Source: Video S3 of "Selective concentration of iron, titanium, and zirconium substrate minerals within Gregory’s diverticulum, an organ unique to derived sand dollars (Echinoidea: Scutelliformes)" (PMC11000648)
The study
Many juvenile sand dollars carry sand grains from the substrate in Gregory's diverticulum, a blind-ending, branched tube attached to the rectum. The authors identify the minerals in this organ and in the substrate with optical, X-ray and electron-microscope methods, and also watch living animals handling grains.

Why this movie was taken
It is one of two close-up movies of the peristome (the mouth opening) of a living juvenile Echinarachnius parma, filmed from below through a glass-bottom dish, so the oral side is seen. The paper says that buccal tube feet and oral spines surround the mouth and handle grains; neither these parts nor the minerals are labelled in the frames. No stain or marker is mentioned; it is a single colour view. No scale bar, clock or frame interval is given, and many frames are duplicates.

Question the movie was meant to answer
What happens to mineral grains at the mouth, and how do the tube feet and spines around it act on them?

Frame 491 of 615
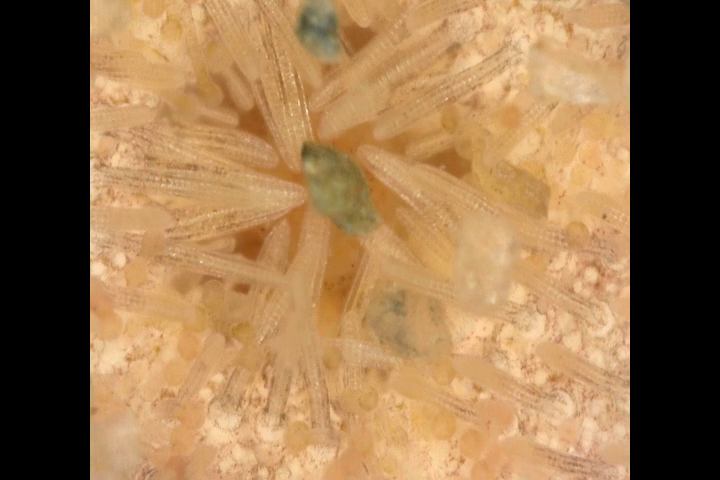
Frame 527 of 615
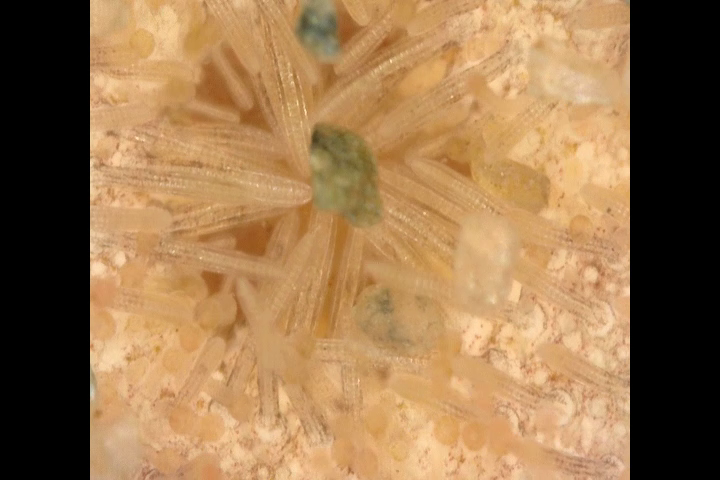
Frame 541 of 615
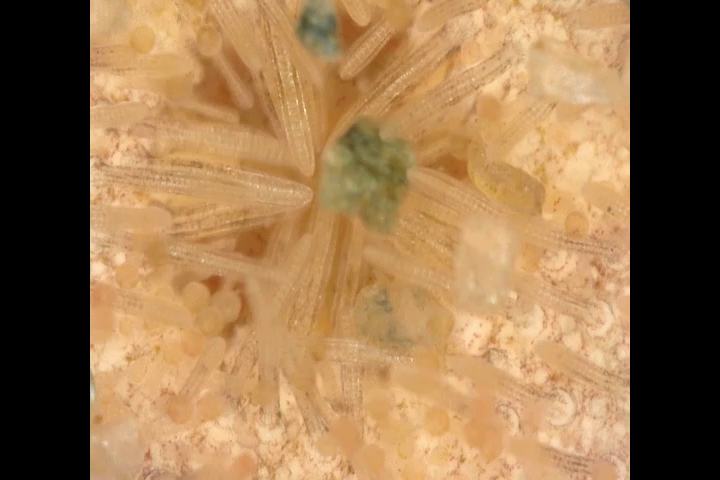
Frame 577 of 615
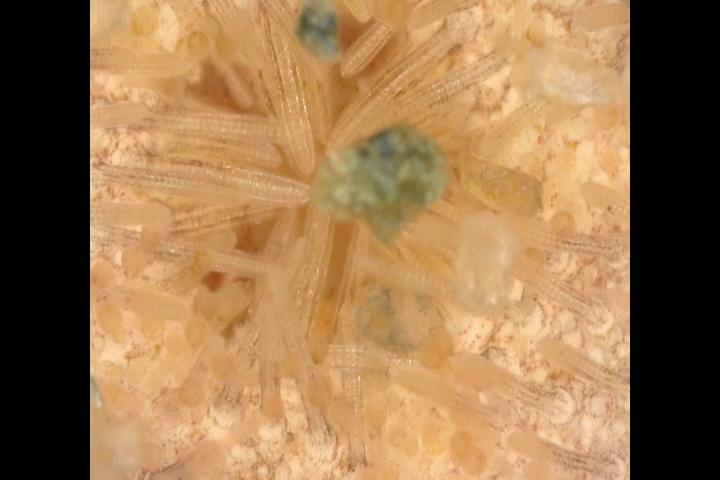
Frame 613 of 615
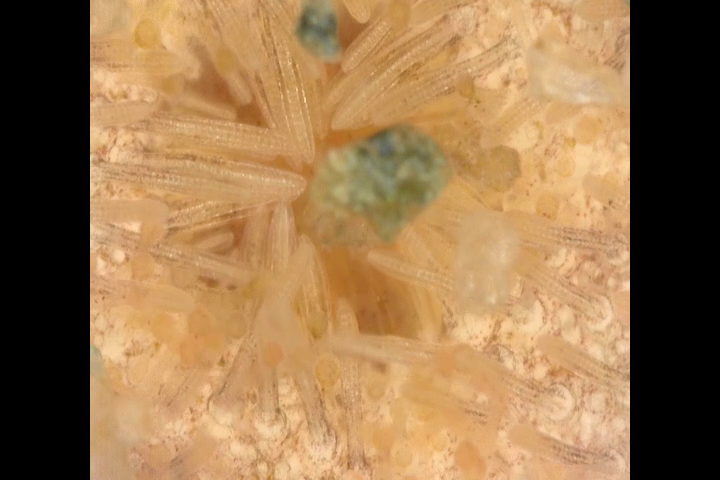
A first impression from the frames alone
Patchy grain is drawn inward abruptly, leaving the visible tube foot behind. Seen: the patchy grain sits just outside the ring at 577, has moved inward by 595, and has left its place by 613. By then an empty amber gap remains and a faint speckled rim shows behind the dark grain. The frame-by-frame notes place the jump in a few recorded images and say the stalked, round-tipped tube foot at the trailing edge is left behind. They also say a crosswise spine closes the space only afterwards. Inference: the final force comes from the mouth side, since the visible appendages neither lead nor push. Hidden buccal tube feet are the leading candidate. This would divide the labour: outer tube feet and spines hold and turn a grain, and a hidden puller takes it in.

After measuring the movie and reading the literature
Sand grain slips mouthward with nothing visibly pushing
In a young sand dollar filmed from below, a pale grain parked beside the mouth for most of the clip is shifted, then moves suddenly behind another grain toward the mouth while the tube foot that had touched it stays where it was; what moves it cannot be seen.

What cannot be settled comes first: no appendage is seen gripping the grain, and no file offers a side view or faster pictures, so the cause of the movement is untested.

A juvenile sand dollar lies on glass and is filmed from below. A pale, blue-veined grain sits beside its mouth while spines turn a dark grain. The first reader saw the pale grain drawn in abruptly at the end.

That is real, for this one grain. It shifts only a few pixels between pictures up to 581. It then turns and moves slowly inward, its outer edge against a crosswise spine (583-595). In the next two distinct pictures, 599 and 605, that edge jumps roughly 90 pixels and the grain goes behind the dark one. The amber gap it leaves grows from about 550 to over 5,000 pixels and stays open to the end. Duplicate frames sharpen the jump, but the change persists. The rim behind the dark grain has the pale grain's veining and is bluer than what was there before.

Three additions matter. The grain was further in at frame 1 and moved out by frame 19, so this is a return. The tube foot left behind had its disc on the grain's near face at 571-583. And spines at the inner edge swung aside before the jump. No spine closes the space afterwards.

What moves it? In 4 of 4 fast moves examined, one here and three in s007, the tracked spines lag the grain. The closest match, s007 646-658, has a small dark grain pass about 90 pixels beneath a crosswise spine that advances about 9. These moves were picked by hand, apparently come from one animal, and not every trailing edge was tracked. Evidence the other way is real: that spine had swept 21 pixels inward over 640-655; a slower s007 move goes in step with the spines; and the slow phase here looks like a push. Strong suction is less likely, since the soft tube foot was not bent mouthward. Movement behind the dark grain is upward in this view, which suggests lifting. A hidden puller, most simply buccal tube feet, is favoured at just over even odds.

The paper already says buccal tube feet and spines incorporate or reject grains, and cites this movie for rejection although its caption says swallowing. It does not analyse this grain. What is left is a modest example of a known behaviour: a grain moved out can be taken back. Whether it was swallowed is unknown, because the clip ends.

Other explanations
1. Spine push or flick with release, about 27%. FOR: the lower spine touches the outer edge to 595; a flick could fall between pictures; the s007 cross spine sweeps inward 21 px over 640-655; slower s007 motion goes with the spines. AGAINST: in the fast steps the grain outruns the tracked spines by roughly 20-80 px, and in s008 it does not fall back by 613.
2. The visible tube foot pushes off or throws the grain, about 8%. FOR: its disc is on the near face at 571-583 as motion begins. AGAINST: it is left behind before the fast phase.
3. Suction or flow from jaw or mouth-membrane movement, about 7%. FOR: speed. AGAINST: the soft disc beside the grain is not drawn mouthward, and the dark grain moves 0 px from 577 to 613, though that grain may be held.
4. Artefact, about 3%. Dropped pictures exaggerate abruptness, but the new position and open gap persist to the end.

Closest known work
Nearest: PMC11000648 (opened; source): same animals and appendages, and the general claim that buccal tube feet and spines take in or reject grains. Left as new: only the timing of one grain's return and fast last move, with lagging spines.
PMC2842294 (opened): Clypeaster juveniles manipulate small particles with tube feet while the mouth membrane holds them and the jaws rub; adults carry particles to the mouth with accessory tube feet. Different species, no rapid draw-in described in the passages read; no buccal tube feet seen in postlarvae.
PMC13564506 (opened): reviews transport to the mouth by oral spines and tube feet and crushing inside the jaws; anatomy only.
From memory, not read, a lead only: 1980s functional studies of sand dollar tube feet and feeding by Mooi, Telford and Ghiold, which may already describe this.

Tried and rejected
Template tracking of the grain failed at the turning step (NCC 0.33), so edges there are by eye. The blend test did not explain 599. The column-profile edge after 605 was contaminated by the cross spine, so the rim edge is by eye. Spine tracking in s007 was added to test a push: spines lag in the fast steps but move with the grain in a slower step, and the top spine at 841-847 matched poorly. Speed in real units is impossible without scale or interval. s006 too coarse. Rim as tissue judged unlikely. 'A spine closes the gap afterwards' not borne out by 613. No full census of fast moves was made.

